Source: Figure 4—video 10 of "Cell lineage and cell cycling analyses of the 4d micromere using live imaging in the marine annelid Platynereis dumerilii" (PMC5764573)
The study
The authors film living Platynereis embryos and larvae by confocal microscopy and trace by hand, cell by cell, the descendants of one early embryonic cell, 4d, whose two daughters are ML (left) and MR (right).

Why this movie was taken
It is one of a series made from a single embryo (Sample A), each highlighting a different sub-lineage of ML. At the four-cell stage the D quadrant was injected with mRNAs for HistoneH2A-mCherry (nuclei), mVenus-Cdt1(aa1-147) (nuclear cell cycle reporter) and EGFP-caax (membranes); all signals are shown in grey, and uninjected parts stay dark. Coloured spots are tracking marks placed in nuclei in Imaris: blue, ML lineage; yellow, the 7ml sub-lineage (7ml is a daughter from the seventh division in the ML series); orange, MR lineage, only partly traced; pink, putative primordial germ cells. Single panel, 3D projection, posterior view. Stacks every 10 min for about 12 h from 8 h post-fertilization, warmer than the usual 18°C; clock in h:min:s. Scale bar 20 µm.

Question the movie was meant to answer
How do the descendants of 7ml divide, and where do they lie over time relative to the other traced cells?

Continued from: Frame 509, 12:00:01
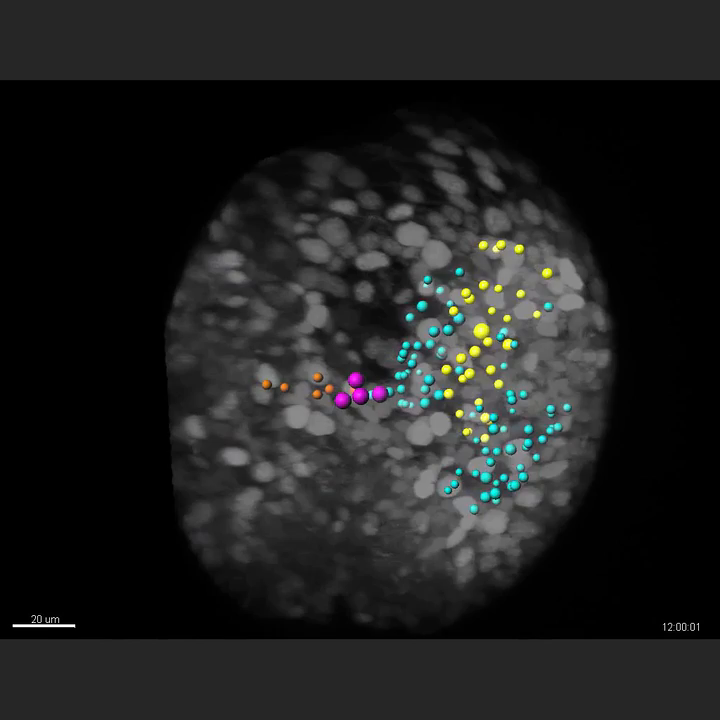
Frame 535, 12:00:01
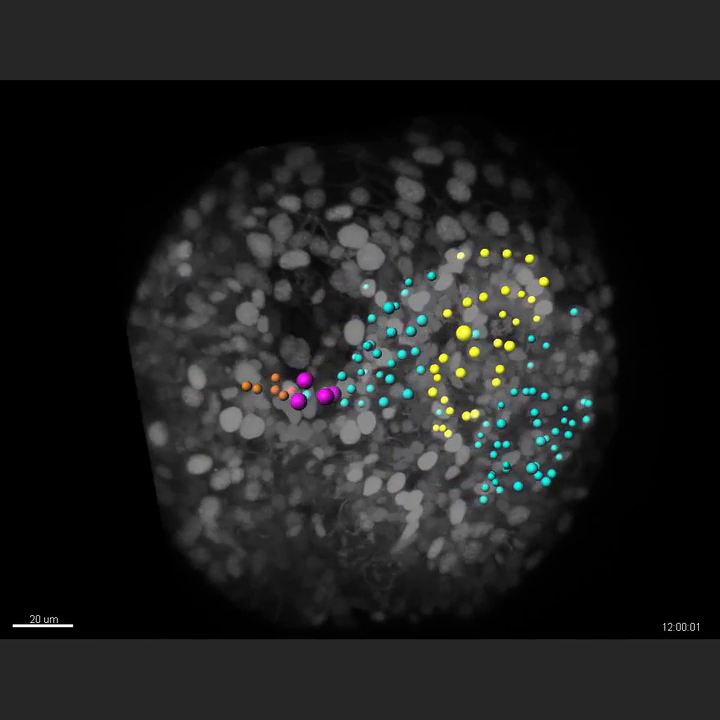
The embryo stays at its 12:00:01 endpoint; only the viewing angle, now more fully from the inside, has changed. It shows the 7ml clone as a largely uninterrupted left territory: its roughly 32 cells still span about 60 µm, now about 35–40 µm wide, between the medial ML descendants and the flank group. Most other ML cells that projected among the clone now lie clear on its outer side, so my earlier picture of several intermingled border cells was largely a depth effect. One ML cell beside the large 7ml cell and another at the lower end still overlap it.

Shifts grade steadily from flank cells through 7ml and medial cells to germ cell candidates, which move oppositely to flank cells. This supports the earlier depth order, with the flank deepest from the posterior surface. Outer MR cells shift less than those near the midline, hinting that the partly traced right side also slopes inward, as a mirror-image band would.

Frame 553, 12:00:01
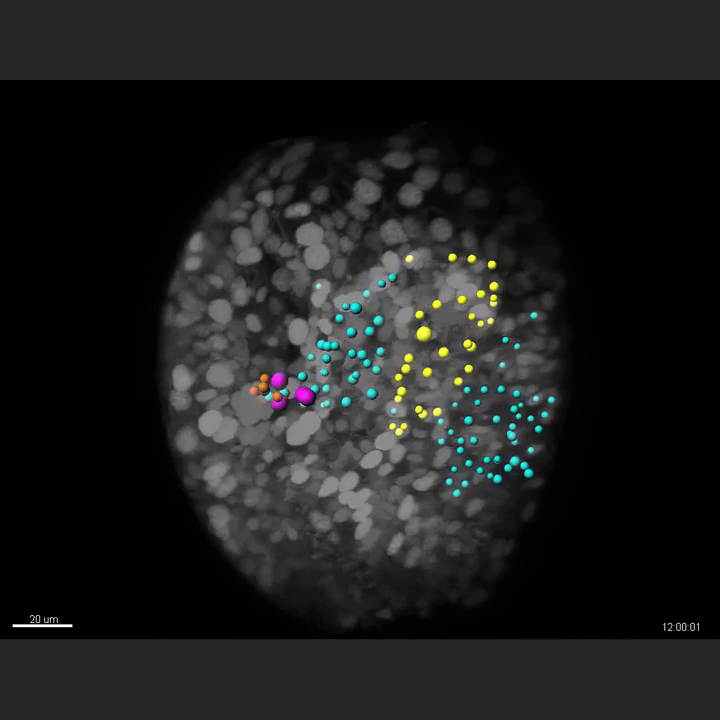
The embryo is still at its 12:00:01 endpoint and no cell divides; the finished stack keeps turning, toward a more oblique inside view. The 7ml clone keeps its roughly 60 µm length while its projected width falls from about 39 to 34 µm, which is foreshortening, not convergence. Its gap from the medial ML descendants opens again, from about 4 to 8 µm in its lower half, so the two territories stay mostly distinct although the gap's size depends on view.

The 8ml descendant beside the large 7ml cell slips behind it. Seen from inside, that places it slightly nearer the posterior surface, but by only about 3 µm, less than a nuclear diameter, so it remains a neighbour of that cell. The ML cell at the clone's lower end, also an 8ml descendant in the companion tracks, still moves with its 7ml neighbours. Two medial-clone cells therefore lie in 7ml territory, and mixing is slight but real.

MR cells now project onto the germ cell candidates, two of which nearly coincide. Both effects come from alignment in depth; neither is migration or tighter clustering.

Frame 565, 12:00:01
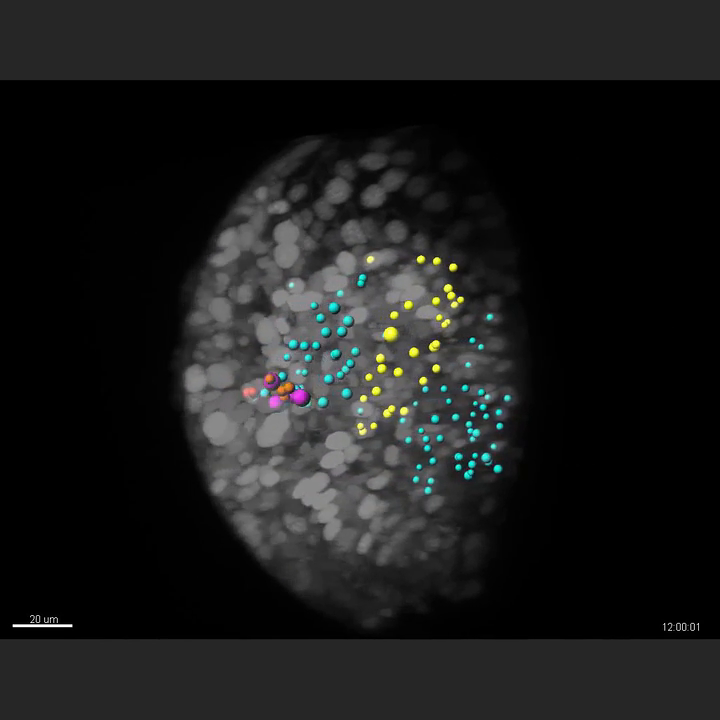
The embryo is still at its 12:00:01 endpoint and no cell divides; the stack keeps turning, now toward a more edge-on view from the inside. The labelled D-quadrant tissue foreshortens from about 135 to 115 µm, yet the 7ml clone stays about 60 by 35 µm. Its arrangement is therefore stable to this turn: a left territory between the medial ML descendants and the flank group. The gap on its medial side narrows at the lower end, from about 9 to 6 µm, but no cells cross it. The ML cell at that lower end again shifts with its 7ml neighbours, further support for a true border neighbour.

Germ cell candidates barely shift while 7ml cells move about 12 µm, and several MR cells slip the other way and now pass in front of them. That fits MR lying on the far side of the midline at another depth, so this overlap is neither contact nor mixing of left and right mesoderm. Only three germ cell candidates are distinct because two align in depth.

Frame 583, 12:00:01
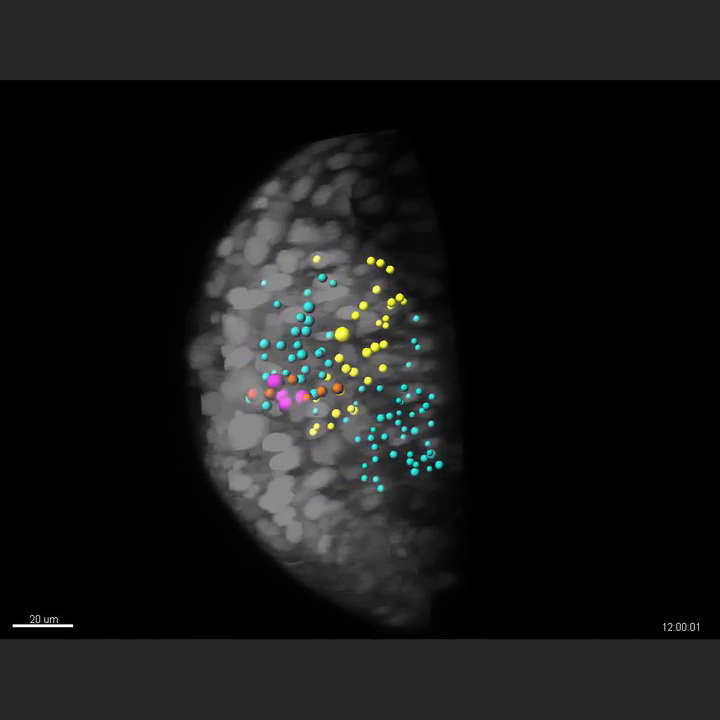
The embryo remains at its 12:00:01 endpoint, and the finished stack turns toward a side view, apparently from the right. MR cells slide up to about 16 µm one way while the large 7ml cell shifts about 16 µm the other, and two MR cells now pass in front of the 7ml clone's lower end. This is right-side mesoderm crossing left-side mesoderm in projection, not mixing.

The view independently supports the earlier depth order: crowded untracked nuclei line the posterior margin, followed inward by the medial ML descendants, the 7ml clone and the flank group. The left mesodermal band therefore reaches from beneath probable ectoderm into the interior.

The gap between the clone and the medial ML descendants now nearly closes in its lower half, so its absence of crossing cells in the last view was a weak test of separation. All four germ cell candidates are distinct again, confirming that two had been aligned in depth, and they stay compact.

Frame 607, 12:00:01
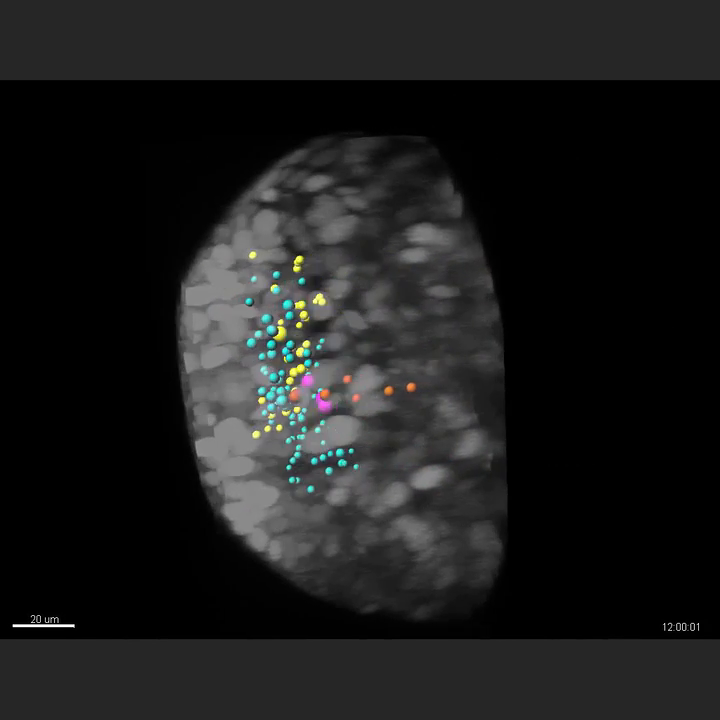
The embryo is still at its 12:00:01 endpoint and no cell divides; the turn has passed the right-side view and is heading back toward the posterior. The two MR cells that crossed the lower end of the 7ml clone now lie 20–28 µm beyond the germ cell candidates, on the side away from ML, so that crossing was projection. The MR cells that lay deepest in the side view are now the most lateral. The right lineage therefore slopes inward from the midline, as a mirror image of the left band would, although only about six right cells are traced.

The ML territories collapse into a narrow band, about 25 µm across in its upper part. The 7ml clone and medial ML descendants overlap because they are stacked in depth, not because they have mixed. The germ cell candidates sit on this band's midline side, two or more now aligned. One MR cell still projects onto ML cells, so separation at the midline cannot be judged from this angle.

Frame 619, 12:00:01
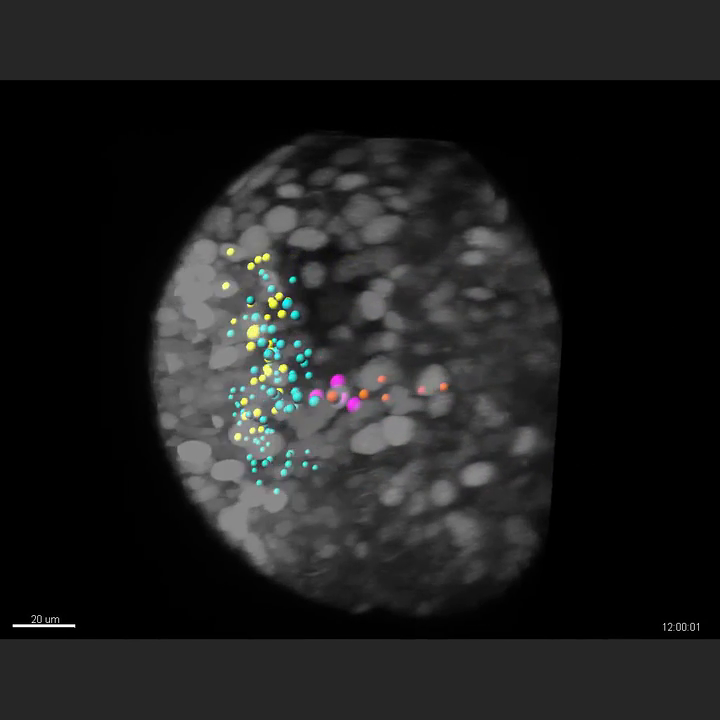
The embryo is still at its 12:00:01 endpoint and no cell divides. As the finished stack turns back toward the posterior view, left and right lineages separate again: every tracked MR cell now lies clear of the ML cells, with the germ cell candidates between them. The MR cell that projected onto ML cells moves about 12 µm away and now overlaps the germ cell candidates instead, so that crossing was projection, not midline mixing. All four candidates are distinguishable again, one partly hidden. One ML cell still overlaps their left edge.

Several medial ML descendants slip past the 7ml cells to emerge on the midline side, while the large 7ml cell moves about 8 µm the opposite way and the flank group about 11 µm. These graded shifts fit the earlier depth order, with medial descendants nearest the posterior surface, then 7ml, then the flank. The territories still overlap here, so the border between 7ml and medial cells cannot be judged from this angle.

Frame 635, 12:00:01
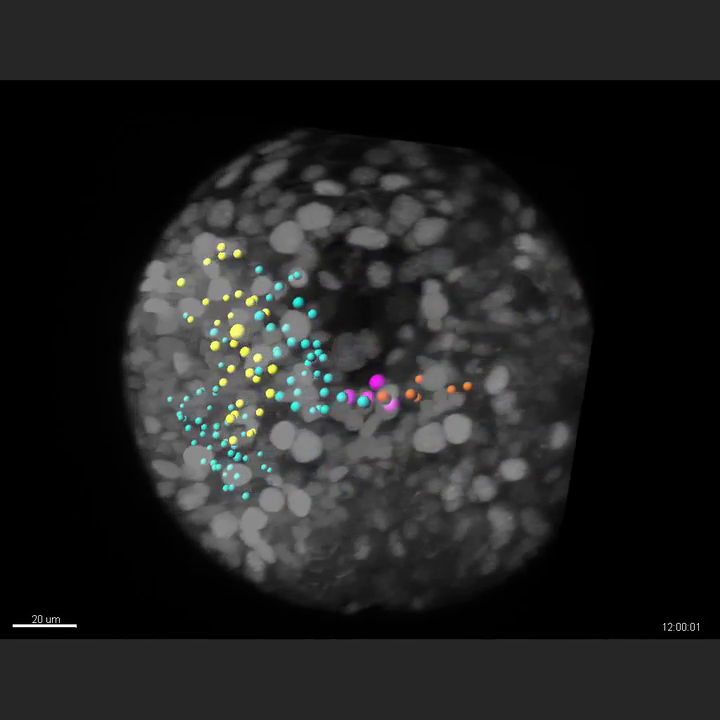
The embryo is still at its 12:00:01 endpoint and no cell divides; turning the finished stack back toward the posterior separates the three left-side territories again. The ML band opens from about 28 to 55 µm across, with medial descendants near the midline, the roughly 60 µm 7ml strip beside them, and the flank group beyond its lower end. Their recent overlap was therefore stacking in depth. The border is still not a clean gap: medial cells come within about 3 µm of 7ml cells in projection, and one 8ml descendant keeps pace with the large 7ml cell about 7 µm away, as expected for a true neighbour at similar depth.

The innermost MR cell shifts about 16 µm, against about 10–12 µm for most germ cell candidates, and overlaps one from the front. It therefore lies nearer the posterior surface than they do, while the outer MR cells, which shift least, lie deeper, so the right lineage slopes inward away from the midline. One ML descendant again projects among the candidates, leaving close association likely.

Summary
4d's left daughter ML acts as a stem-like cell that builds the probable left mesodermal band in sequence. By 2:22 it has five tracked daughters besides the two germ cell candidates on its side, one about every half hour. 7ml, the newest, lies next to ML. By 3:13 ML divides again, but the large cell left in its place is the daughter 8ml; companion tracks of this embryo show that the remaining ML cell, 8ML, is a small cell beside the germ cell candidates. It stays single until about 6:40 and has only about five descendants at 12:00, so the daughters' divisions supply most growth.

7ml divides between 3:02 and 3:13, and its clone reaches three cells at 4:00, eight at 5:41, about 14 at 8:02, 26 at 10:33 and 32 at 12:00. It stays compact at first, then spreads laterally and lengthens into a strip about 60 µm long. Division, rearrangement and shared tissue movement may all contribute. The four germ cell candidates gather near the midline with no division seen. After 12:00:01 the finished stack only turns, showing the band running inward and forward beneath probable ectoderm.

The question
The movie answers position fairly clearly and division only partly. 7ml's descendants form a largely coherent block between the medial cells, mainly 8ml descendants, and the older flank group, matching birth order. The 10:33 and 12:00:01 posterior views show this, the inside view separates the three territories best, and the side views show depth: 7ml cells average roughly 15–30 µm further from the posterior surface than the medial group, depending on the axis used, and flank cells lie deeper still. Depth here is roughly distance toward the head, so older daughters' descendants lie further forward. The 7ml block matches the region labelled segment 2 in the companion animation, between 6ml (segment 1) and 8ml (segment 3). The border is not perfect: two 8ml descendants sit within 7ml territory, about 5–6 µm from 7ml cells.

Division is quick early, with three doublings between about 3:02 and 5:41, then slower, with two by 12:00. Early divisions look unequal, but mark size is weak evidence, and individual pedigrees and cell cycle phases cannot be read from these frames.

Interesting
1. One 7ml cell stays much larger than its relatives until it probably divides about 9:10 into two similarly large cells; a single large 7ml cell at 12:00 is probably its descendant. It could be a secondary stem-like cell that buds off small daughters, or an early-differentiating one. Confidence is moderate that a large-marked cell is present, low about its role. Extracting its track, measuring nuclear volume and Cdt1 separately, then staining for muscle and stem-cell markers would test this.

2. ML's fast budding ends by 3:13: 8ml takes the large cell's place and is subdivided into about 30 cells, while 8ML divides slowly next to the germ cell candidates. 8ML might found posterior growth-zone mesoderm. In older larvae that zone lies just behind the germ cells, and its cells take up EdU from 14 hours post-fertilization (PMC3348064). Confidence is high in the change, low about fate. Photoconverting 8ML and following it with growth-zone markers would test it.

3. Germ cell candidates do not divide while ML's other progeny multiply. This fits EdU work in which the four germ cells take up no label when exposed after 8 hours, up to 7 days (PMC3348064), so the arrest looks fairly certain. One or two small 8ML descendants stay close by; a supporting role for them is speculative, since apparent contact depends on view. Ablating 8ML and scoring germ cell number and position would test it.

